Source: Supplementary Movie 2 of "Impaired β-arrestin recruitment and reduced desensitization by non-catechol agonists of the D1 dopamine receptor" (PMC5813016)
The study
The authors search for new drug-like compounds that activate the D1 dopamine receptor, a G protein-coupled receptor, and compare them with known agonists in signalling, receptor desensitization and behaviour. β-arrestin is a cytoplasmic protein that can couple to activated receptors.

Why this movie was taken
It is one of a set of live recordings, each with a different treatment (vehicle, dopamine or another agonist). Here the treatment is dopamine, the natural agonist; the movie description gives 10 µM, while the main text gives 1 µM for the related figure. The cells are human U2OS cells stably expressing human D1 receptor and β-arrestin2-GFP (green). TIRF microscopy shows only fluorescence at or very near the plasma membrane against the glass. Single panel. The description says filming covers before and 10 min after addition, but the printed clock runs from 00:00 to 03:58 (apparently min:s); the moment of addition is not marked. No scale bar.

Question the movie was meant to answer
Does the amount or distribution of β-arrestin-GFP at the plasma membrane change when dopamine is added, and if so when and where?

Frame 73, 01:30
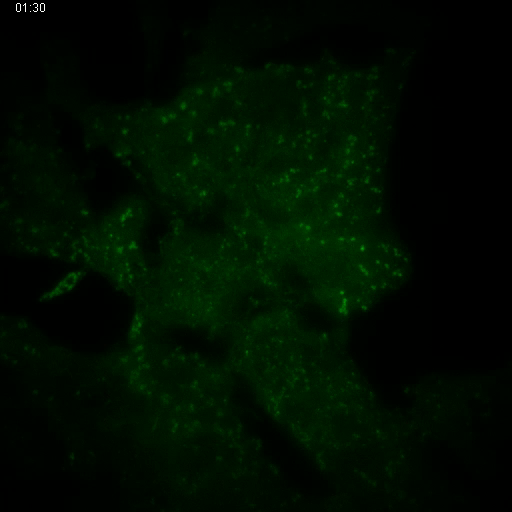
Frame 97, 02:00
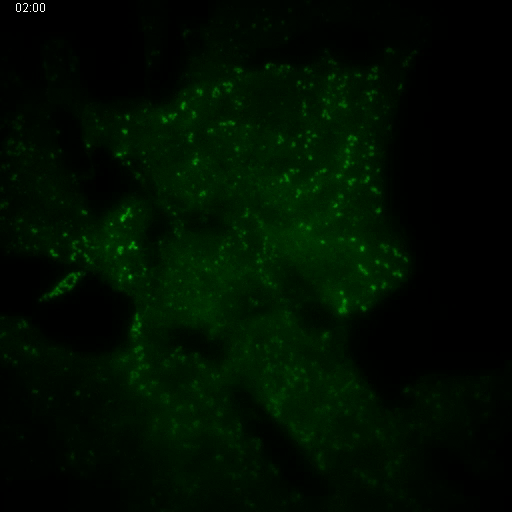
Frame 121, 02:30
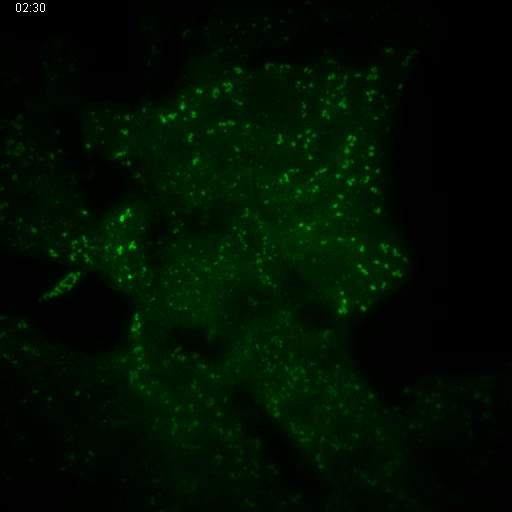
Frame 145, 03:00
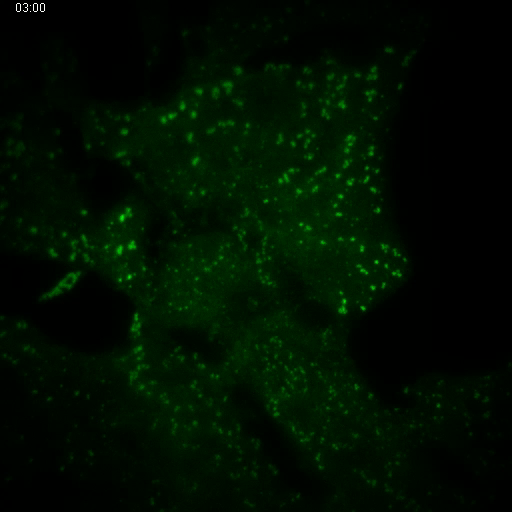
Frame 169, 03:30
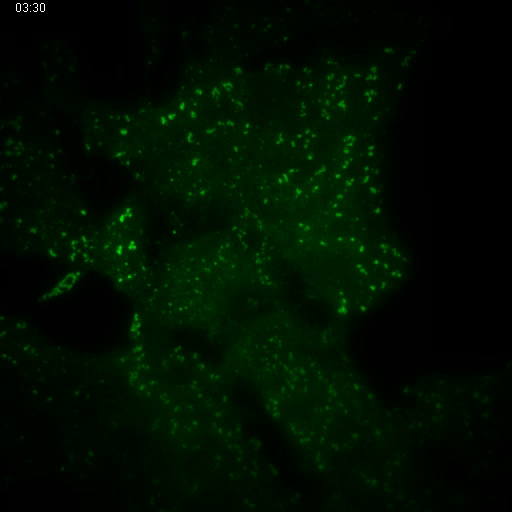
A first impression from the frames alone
Fine arrestin puncta line up in persistent curved chains beside the dark gaps. From about 01:27, and clearly by 02:10, small regularly spaced puncta form one long curved row and shorter rows next to it. They keep their course to the end while arrestin accumulates. Randomly placed pits would rarely produce such lines. The rows follow the edge of the dark zones, so they probably trace a physical boundary: the rim of membrane contact, a fold, a hidden cell-cell border, or a cytoskeletal bundle that positions pits. If it is a cell border, the 'large cell' is really several overlapping cells, which would also explain why its parts respond differently.

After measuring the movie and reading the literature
Arrestin spots fill in a faint curved line
In one cell field given dopamine, sixteen arrestin spots come to lie along a short curved line; nine of them could already be seen faintly before the response, but whether the line is more than chance, and what it follows, could not be tested.

It could not be shown that this line of arrestin spots is more than chance. Three tests against randomized spot positions were negative, but they also missed rows that are plain to the eye in other movies and many planted rows, so they decide little. Clathrin, actin and membrane markers, needed to say what the line follows, do not exist for these files.

What is seen is one curved row in one dopamine-treated field. Sixteen spots lie along about 93 pixels; the row moves by no more than about a pixel, and 15 of 16 spots are present in every interval from frame 98 to the end. Its contrast rises roughly threefold before easing. Spacing is uneven.

The row does not wholly begin at 01:27. Nine of the 16 spots can be detected in the first frames, and the line was then already 23% brighter than its flanks, a level reached by 0.6% of copies of the curve placed elsewhere. This favours a pre-existing structure, with limits: the curve was traced on late spots, only one of four spots in the top third was visible early, and signal between beads was ordinary. Over the field, 360 of 927 late spots had an earlier counterpart, well above the 7% expected by chance but a minority.

Rows can also be seen by eye, early on, in two of three other movies: along edges and gap rims with SKF-81297, and in fibre-like lines with PF-6142, which recruits little arrestin. None of the four areas measured there beat chance.

The first reader suggested the rim of a gap or a hidden cell border. Spots are not enriched near gaps generally. A faint dark seam runs toward the top of the row, and its middle third was brighter on the right before dopamine, but this difference nearly disappears later and is not shared by the other thirds. Beside the row, spots rise 4.3-fold on the right and 3.3-fold on the left, while the absolute gain is larger on the left. A border remains possible but is not favoured.

The source paper counts the spots and calls their sites presumptive clathrin-coated pits. It prints this field, where a streak is visible at 10 and 30 minutes, without remark; Figures 2 and 4 add counts and signal. U2OS cells are known to carry long-lived clathrin lattices at adhesions, and arrestin is known to cluster in clathrin pits. The plain reading is a modest, partly pre-existing line of such sites, of unknown cause.

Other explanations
1. Hidden cell-cell seam or overlap, about 25%. For: a thin dark line near (252,165)-(260,208) runs toward the chain top; in the middle third the right side was brighter than the left before dopamine (34.6 against 27.9). Against: that step nearly vanishes late (30.8 against 28.5), is small and reversed in the top third (29.9 right, 32.9 left) and absent at the bottom (27.2, 27.7). The apparent 4.8-fold right against 3.05-fold left response shrinks beside the chain itself to 4.3 (n=12) against 3.3 (n=21), and absolute gain is reversed: median 6.0 right, 12.5 left.
2. Actin- or adhesion-guided sites in one cell, about 25%. For: straight fibre-like rows in PF-6142. Against: this row is curved, with no filament resolved.
3. Rim of a non-contact zone, about 15%. For: dark areas flank it. Against: no rim enrichment; the lower right gap grows (503 to 820 dark px) mostly after frame 113, once the row is formed.
4. Chance line picked by eye, about 30%. For: every spot-only test is negative. Against: those tests have low power; intensity ridge rank.
5. Artefact, under 3%: drift under 1 px; band values far below saturation; a streak shows in the printed images of this field.

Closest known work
Nearest: PMC10225744 (opened, passages): U2OS cells on uncoated dishes carry abundant long-lived flat clathrin lattices at adhesions. Same cell type and TIRF; marker AP2, no arrestin or receptor. What is left as new is one curved arrestin row in one D1-receptor field.
PMC9681205 (opened): arrestin2-EGFP clusters with receptor in clathrin-coated pits after agonist; other receptor, HEK293, no rows.
PMC2731173 (opened): plaques and hot spots at fixed sites on adherent membrane; no arrestin.
PMC10920918 (opened): punctate or worm-like AP2-rich adhesions that interconvert with focal adhesions; possible source of lines, not GPCR.
PMC5511353 (opened): plaques serve LPAR1 but overlap little with stress fibres, against rival 2.
PMC4227836 (opened, one passage): CB1R and arrestin in clathrin pits; nothing on layout.

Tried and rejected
Longest-chain count, arc scan, flank-penalised path score: negative and insensitive to visible rows. Background ratio map for a border: no clean boundary. Rim enrichment: absent. Special ridge between beads: absent. Regular spacing: unsupported. Claim from the first draft that dopamine mostly brightens existing sites: dropped, since 39% of late spots were detectable before. Claim of stronger response to the right of the line: weakened.

